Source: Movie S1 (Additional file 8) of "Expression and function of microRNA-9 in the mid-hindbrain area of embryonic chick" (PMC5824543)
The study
The authors map where the small RNA miR-9 is found in the early chick brain, then raise or lower its level by electroporation and examine gene expression, neurone formation and proliferation around the mid-hindbrain boundary.

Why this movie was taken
It follows miR-9 activity in single living cells. Chick midbrain was electroporated ex ovo (stage HH10 in the methods) with the sensor DFRS-S9 and imaged by confocal microscopy. Green (GFP) marks every electroporated cell. Red (RFP) carries a miR-9 target sequence, so active miR-9 silences it: green with red (yellow-orange) means no active miR-9, green alone means active miR-9. The caption places neural crest cells at the top and midbrain neuroepithelium at the bottom; whether this holds for every view in the file is unsure. Caption timing: 6 h, one picture every 10 min, from late HH13; the methods give 30 min intervals, and the frame count does not clearly match either. No clock or scale bar is visible in the frames checked.

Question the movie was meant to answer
Which midbrain cells have active miR-9, and is this related to whether they are dividing progenitors or differentiating cells?

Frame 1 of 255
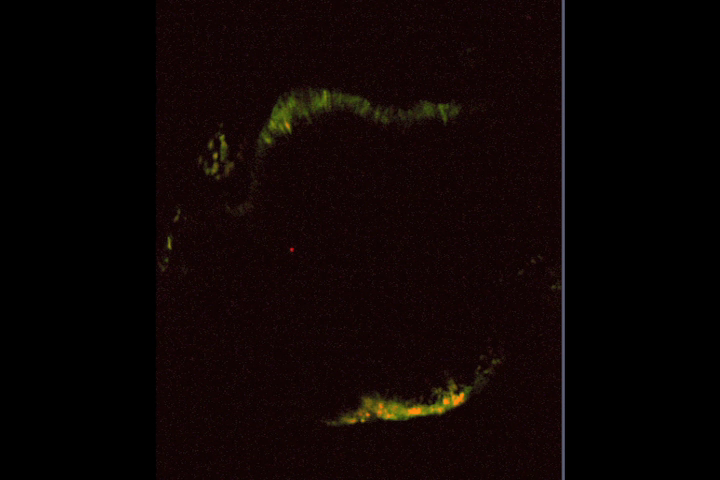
The embryonic chick midbrain is a tube walled by pseudostratified neuroepithelium. Each progenitor spans the wall, and in this kind of epithelium its nucleus moves away from the lumen for DNA synthesis and back to the lumen to divide. Some daughters later leave the cycle and become neurons, while neural crest cells leave the dorsal tube and migrate. In other vertebrates, miR-9 represses progenitor genes such as Hes/Her family members and favours differentiation. In chick, those Hes genes do not seem to be miR-9 targets around the mid-hindbrain boundary, FGF8 is one, and miR-9 activity there begins at about HH14 (PMC7719755), close to the start of this movie. The sensor reports that activity in single cells: GFP marks every electroporated cell, and active miR-9 silences the RFP carrying its target sequence.

At the start, sensor output already differs between tissues. The upper band is probably neuroepithelium, because slender cells stand side by side across its thickness. This fits poorly with the caption's placing of crest at the top. Most of its cells show GFP with little RFP, suggesting miR-9 activity, though one cell near the inner edge retains strong RFP. The lower sheet, of uncertain identity, contains many RFP-rich cells, so miR-9 is probably inactive or weak there. Scattered cells outside the upper band carry both reporters and could be crest or other mesenchyme. Uneven plasmid dose or slow RFP maturation could also shift the ratio, and one frame cannot tell which cells are cycling.

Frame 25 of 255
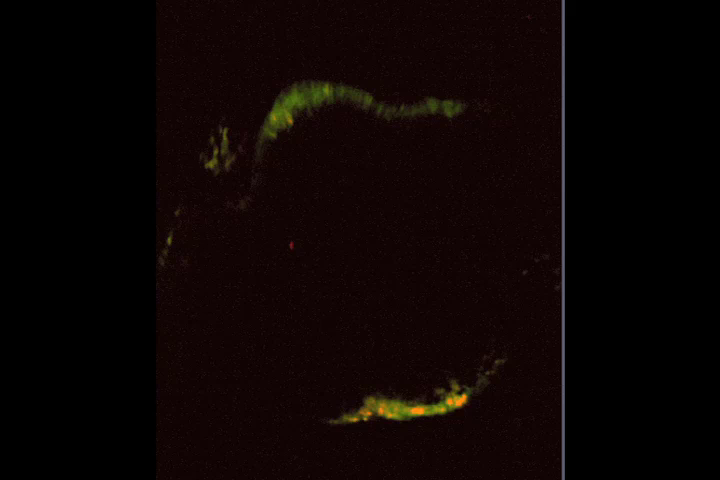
The upper wall is moving outward while the miR-9 readout stays nearly constant. The curved part of the probable neuroepithelium moves about twice as far as its far end, so the wall bows slightly, but the scattered cells beside it and an isolated RFP-only body inside the curve move outward almost as far as the curve. The bowing is therefore part of a shift shared by this whole side of the explant. The lower sheet hardly follows outward and only slides a little sideways, so drift of the whole embryo does not explain it well. Growth and fluid pressure in the lumen expand the brain vesicles at these stages and could push the wall out, though settling or tilting of the tissue could look similar.

Most cells in the band still show GFP with little RFP. The RFP-retaining cell near the inner edge persists, somewhat dimmer, and a neighbour now shows RFP clearly, so low miR-9 activity there may not be confined to one cell. Because existing RFP can outlast a change in miR-9, neither shift proves a switch. RFP-rich cells also persist in the lower sheet. The scattered cells beside the wall look more slender, but the isolated body stretches in the same direction, so smearing by the tissue's own movement is a likelier cause than active crawling. No division is resolvable.

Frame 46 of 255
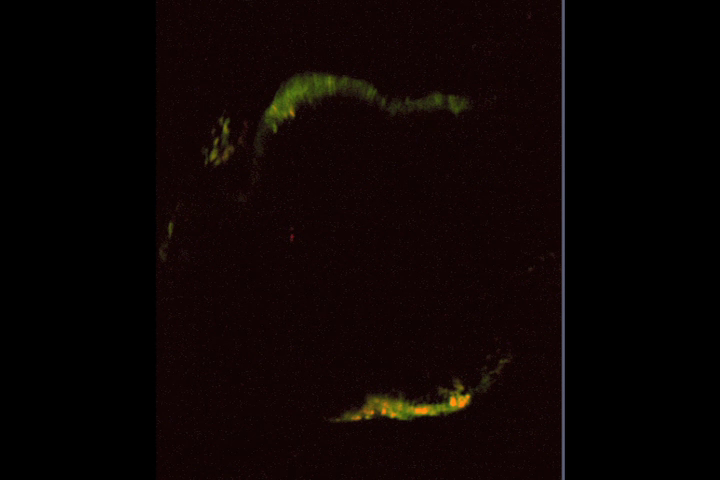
The upper wall and its surroundings are still moving outward together, with little change in miR-9 readout. The curved part of the wall, the scattered cells beside it and the isolated RFP-only body move outward by nearly the same amount. The far end rises about half as far and slides more sideways, and the lower sheet hardly rises but slides the same way. A sideways drift is therefore shared by both tissues, while the outward part belongs mainly to the upper side. Expansion of the vesicle could separate the two tissues, but tilting or settling of the explant around a better-held lower side could do the same.

The band keeps its GFP-rich, RFP-poor state, so miR-9 activity probably persists in most of its cells. The two RFP-retaining neighbours keep their places as the wall moves, which favours a stable difference between cells over a passing fluctuation. Near them, a GFP-rich cell body stands out more clearly at the inner edge. Nuclear movement toward the lumen could explain this, but so could a focal change, and no division follows. The lower sheet remains RFP-rich.

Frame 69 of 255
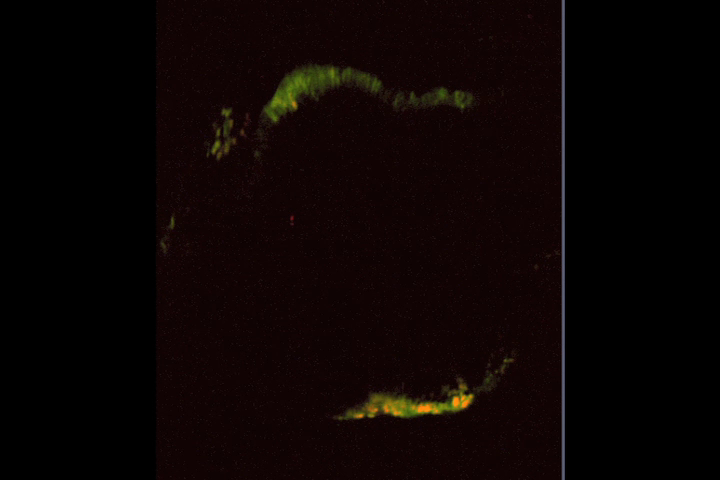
The upper wall is still moving outward while its miR-9 readout stays nearly constant. The scattered cells move with it, and the lower sheet rises less but keeps sliding sideways at about its earlier pace. Drift of the explant therefore explains part of the motion, with tilting or vesicle expansion probably adding the remaining separation.

Within the wall, the strongest RFP-retaining cell stays compact near the inner edge. It lengthens slightly midway through the interval, and a fainter RFP signal lies in line with it farther across the epithelium, as a slender, wall-spanning cell might show, but the main body is short again by the end. The isolated RFP-only body doubles along its direction of travel for part of this time, so smearing by movement could account for the brief lengthening. The neighbour's RFP becomes less distinct. Although rising miR-9 could stop new RFP synthesis, tilt out of the plane fits at least as well, because the faint flank of the wall also fades and a narrow dim gap opens within the labelled band. That gap need not be a tear, since unlabelled cells could fill it.

Most wall cells remain GFP-rich and RFP-poor, and the lower sheet keeps its RFP-rich cells, so the tissue difference is sustained. No division or departure from the wall is resolvable, leaving the link to cell cycle untested.

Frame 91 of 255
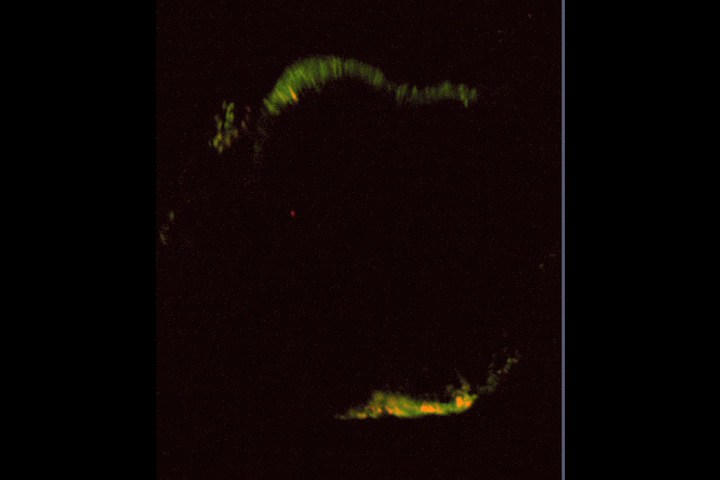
The strongest RFP-retaining cell in the wall now has the slender, radial shape of a neuroepithelial cell. Its compact signal near the inner edge roughly doubles in length, first joined by a patch farther out and then forming one continuous bright streak partway across the epithelium. The soma may be moving or elongating away from the lumen, as in interkinetic nuclear migration. However, GFP-rich neighbours also resolve into sharper radial stripes, so the imaging plane may simply be lying better along the cells' axes. That could also explain the brighter RFP without any fall in miR-9.

Most surrounding cells stay GFP-rich and RFP-poor, so low miR-9 activity in this cell is probably an individual difference, though plasmid dose could contribute. The RFP-rich cells of the lower sheet persist as well.

The wall and scattered cells continue outward while the lower sheet mainly slides sideways, which again fits drift combined with tilting or vesicle expansion. No division is resolvable, so cell-cycle state remains unknown.

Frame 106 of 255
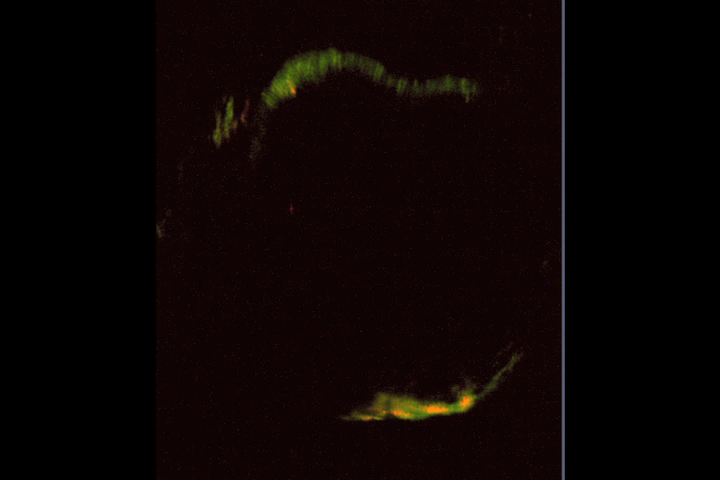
The wall's miR-9 pattern holds while the optical section through it appears to change. The strongest RFP-retaining cell keeps its radial streak for most of the interval. Late on, its outer part fades and the brightest RFP is concentrated again at the inner edge. A soma returning toward the lumen, as before mitosis, could look like this. However, at the same moment the isolated RFP-only body and the scattered cells stretch in one direction, and the wall's stripes blur, so motion or refocusing is the likelier cause of this retreat. It does not argue against soma movement in the earlier lengthening, which came while the isolated body was compact. The scattered cells' slender shapes are probably partly blur.

The dim gap in the wall now fills with weak GFP, which argues against a tear and fits a tilting section. Most wall cells remain GFP-rich and RFP-poor, and the lower sheet stays RFP-rich, so the sustained difference survives these shifts. The wall rises again relative to the sheet, and no division is resolvable.

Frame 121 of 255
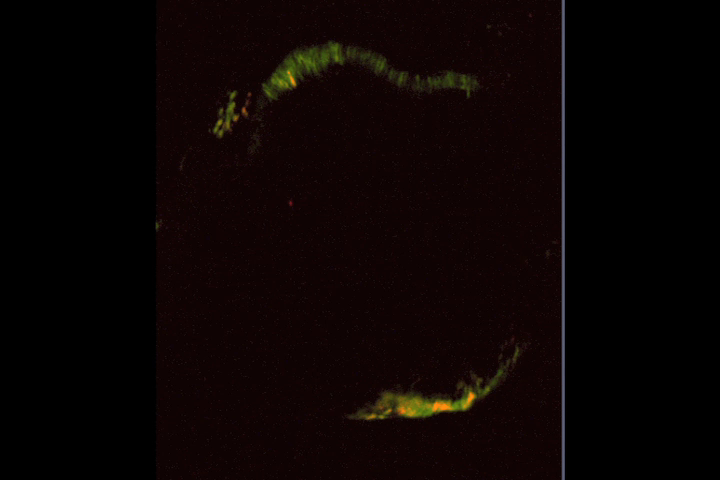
The neuroepithelium keeps its miR-9 pattern, and the strongest RFP-retaining cell again spans part of the wall as a sharp radial streak. Its signal lengthens abruptly as the isolated RFP-only body contracts to a compact spot and neighbouring stripes sharpen. The earlier retreat to the inner edge was therefore probably blur, with no sign of the soma returning to the lumen to divide.

The scattered cells resolve at the same moment into clusters of short bodies, some GFP-rich and some carrying both reporters. Their slender outlines while blurred are therefore no evidence for migration, although crest or other mesenchyme still fits. The RFP-rich members nearest the wall also brighten in this step, which sharper focus alone could produce.

In the lower sheet, RFP-rich patches persist. The one at the bend now stands more upright across the sheet, and the thin arm breaks into small, separate signals. Some cells there may also be epithelial, but tissue identity remains open. miR-9 is probably weak in the RFP-rich cells throughout. The wall rises farther than the sheet, continuing the earlier separation, and no division is resolvable.

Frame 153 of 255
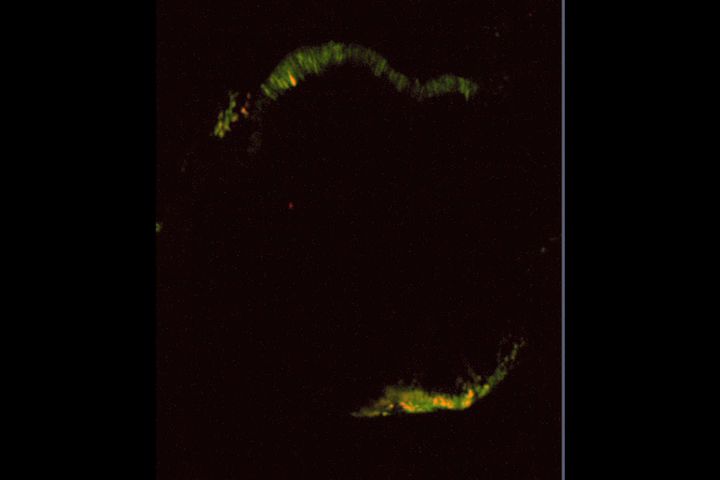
The two tissues stop separating and begin to approach each other, while their miR-9 difference persists. The lower sheet rises slightly as the crest of the wall stays in place, and the wall's far flank dips more deeply late on. Steady vesicle expansion therefore no longer explains the motion well. Local bending, settling of the explant or a shifting section fits better.

In the lower sheet, the RFP-rich patches resolve into smaller spots, probably individual cells or groups, among GFP-rich neighbours. miR-9 activity is therefore probably mixed there at a fine scale, although uneven plasmid dose could contribute. Slender projections near the bend become clearer, but cell departure is not visible.

The strongest RFP-retaining wall cell keeps its streak, then concentrates its signal near the inner edge at the end. The isolated body stays compact this time, making blur less likely. Its soma may be moving toward the lumen, but the simultaneous section change leaves this uncertain, and no division is resolvable.

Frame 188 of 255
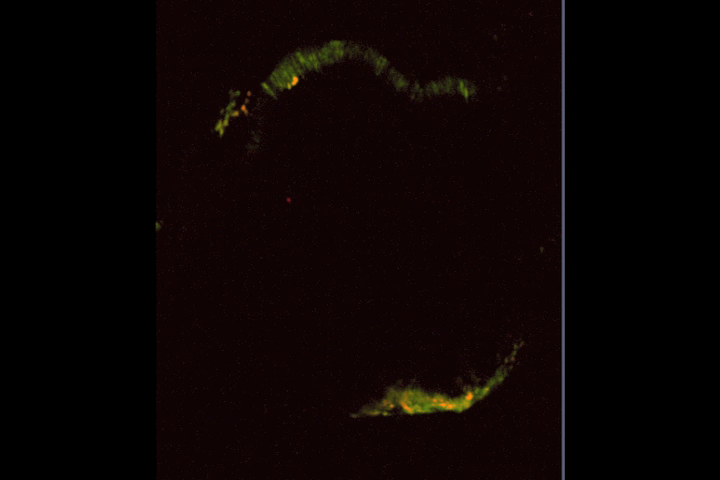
The strongest RFP-retaining wall cell probably enters mitosis. Early in the interval its radial streak collapses, from one picture to the next, into a compact, rounded body at the inner edge, probably the lumenal side, about half as long and somewhat wider. It stays round for most of the interval, then lengthens obliquely along that edge. Its total RFP hardly changes, so the same contents are being packed into a rounder shape, and the wall hardly moves while the isolated RFP-only body stays compact, so blur does not explain it. The apical soma movement I suggested last time gains support. In other neuroepithelia, progenitors round up at the lumen and usually divide into side-by-side daughters. The cell is still one continuous body at the end. A dimmer spot beside it, with some RFP, appears to be the lumenal end of a separate neighbour. If the cell is dividing, its retained RFP would fit low miR-9 activity in a cycling progenitor, though RFP made earlier could persist.

In the lower sheet, RFP-rich groups flatten or shrink and the projections fade, more likely through a shifting section than miR-9 activation. The isolated body moves toward the wall while both tissues stay nearly still, so it is probably not anchored to either.

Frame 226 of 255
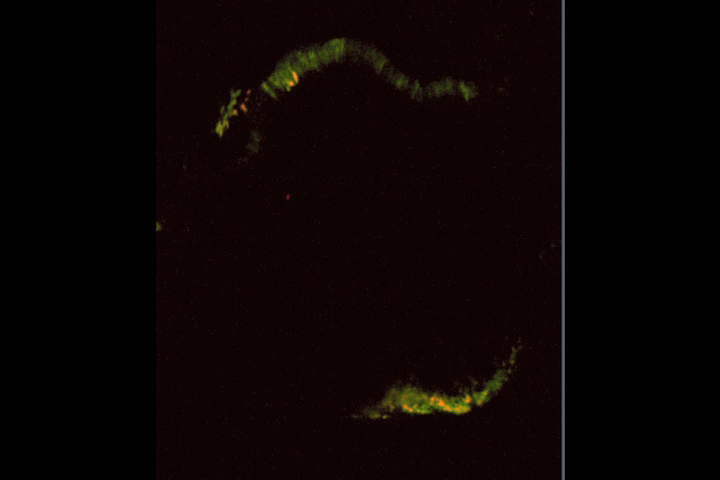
The strongest RFP-retaining wall cell completes what is probably a division at the lumen. The oblique rounded body first becomes dumbbell-shaped along the inner edge, then pinches into two bodies of nearly equal size, both RFP-positive, with a clear gap between them by midway through the interval. Their combined RFP roughly matches that of the single cell before it rounded. If the second body were a neighbour of similar brightness entering the plane, the total should have risen by nearly as much again. The dimmer, GFP-rich neighbour remains visible as a third, separate process beside them, and the isolated RFP-only body stays compact, so blur is not the cause. If pictures are 10 min apart, rounding to clear separation takes about 45 to 60 min. In chick spinal neuroepithelium, progenitors constrict apically over the 30 min before anaphase and relax over the next 30 min (PMC10570144).

The two daughters then behave differently: one becomes a radial streak reaching outward across the wall, while the other stays rounded at the inner edge. Chick neural nuclei are known to leave the lumen either quickly or slowly after mitosis (PMC6051746), so this difference need not mean different fates. Both carry RFP, so a cycling progenitor here probably had little active miR-9, but inherited RFP cannot show whether miR-9 has since risen in either daughter.

In the lower sheet, the RFP-rich patch at the bend shrinks and a narrow notch opens beside the thin arm. This could be local separation of cells or a shifting section.

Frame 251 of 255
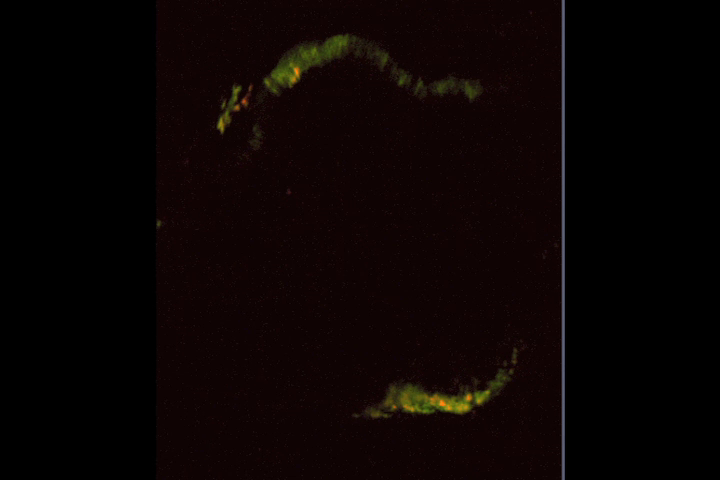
The wall's miR-9 readout holds to nearly the end of the movie, and the two probable daughters stay distinct for most of the interval. The radial one and the rounded one beside its inner end both keep RFP for about an hour after they separate, if pictures are 10 min apart. Neither therefore shows a visible miR-9 switch soon after division, although inherited RFP could hide one. Only in the last picture does the rounded daughter fade into a less distinct signal and the streak's brightest part lie farther outward. Outward soma movement could contribute, but the wall's radial stripes soften and the isolated RFP-only body dims at the same time, so a shifting section is more likely than new miR-9 activity.

The RFP-rich patch at the bend of the lower sheet also weakens, probably for the same reason, while the sheet's other RFP-rich cells persist. The wall and scattered cells move together by a small amount. Across the movie, miR-9 activity appears to differ stably between cells. One low-activity cell was probably a dividing progenitor, but a general link to division or differentiation remains unproven.

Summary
The sensor reports miR-9 through RFP loss: active miR-9 silences RFP, while GFP marks every electroporated cell. The file holds about 34 distinct pictures, each shown for seven or eight frames, which fits the caption's 10 min interval; times below assume it.

From the start, most cells in the upper wall, probably neuroepithelium, have GFP with little RFP, suggesting active miR-9. The lower sheet mixes these with RFP-rich cells, where miR-9 is probably weak or absent. The wall's RFP/GFP ratio stays almost constant to frame 251 (about 5.5 h), although the lower sheet's RFP patches shrink from about frame 121.

The wall moves outward relative to the sheet until about frame 121 (2.7 h), then much less. Vesicle expansion, drift and tilting could all contribute.

One wall cell with strong RFP probably divides. Its signal forms a radial streak by frame 84 (1.8 h), is heaviest near the inner edge at frame 151 (3.3 h), rounds up there at frame 159 (3.5 h), becomes dumbbell-shaped at frame 189 (4.2 h) and is two separate bodies of nearly equal size by frame 204 (4.5 h). Their combined RFP matches that of the cell before rounding. One daughter then becomes radial while the other stays rounded at the edge.

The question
The movie answers this partly. It shows which cells probably have active miR-9: most of the upper wall and some lower-sheet cells (frames 1, 69, 106, 188 and 251). A few wall cells and many lower-sheet cells retain RFP, so miR-9 is probably weak there. My tissue reading conflicts with the caption's placement of crest at the top, so tissue assignments remain provisional.

On division, it offers one case: an RFP-retaining wall cell probably divides at the lumen (frames 159 to 204), which fits low miR-9 in a cycling progenitor. One cell does not make a rule, and plasmid dose or RFP made before miR-9 rose could explain its RFP. Activity begins around the mid-hindbrain boundary at about HH14, and even at HH17 the only neurons in the chick midbrain are dorsal ones (PMC7719755). The many RFP-poor wall cells at this stage are therefore probably mostly progenitors too, so active miR-9 may not mark differentiation alone. No neuronal marker is present, and stable RFP can hide recent miR-9 activation, so a link to differentiation is not shown.

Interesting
1. The wall's fold deepens. The height difference between the crest and the dip beside it more than doubles from frame 1 to frame 251, and after frame 121 the dip itself moves back inward while the crest holds. This could be a forming brain constriction, though tilting could also reveal it. Confidence is low to moderate. Volumetric imaging with a membrane label, followed by Otx2 and Gbx2 staining, would test it.

2. A few scattered cells beside the wall show stronger RFP later, while their GFP-rich neighbours keep a steady ratio. The signal is faint at frame 69, brightens most sharply when the image sharpens at frame 121, keeps rising to frame 151 and then levels off. RFP could be accumulating where miR-9 is low, or these cells could be entering the plane. Confidence is low. A control sensor without miR-9 sites, tracked in three dimensions, and HNK-1 staining for crest would separate these options.

3. An isolated body inside the curve shows RFP without visible GFP, although every electroporated cell should have GFP. It moves outward with the wall and dims to about half by frame 226, even when compact, while the wall's GFP holds. It could be a dying cell whose acidic interior quenches GFP, or autofluorescent debris that bleaches. Confidence is low. Spectral imaging, an unelectroporated control and a death marker would test this.

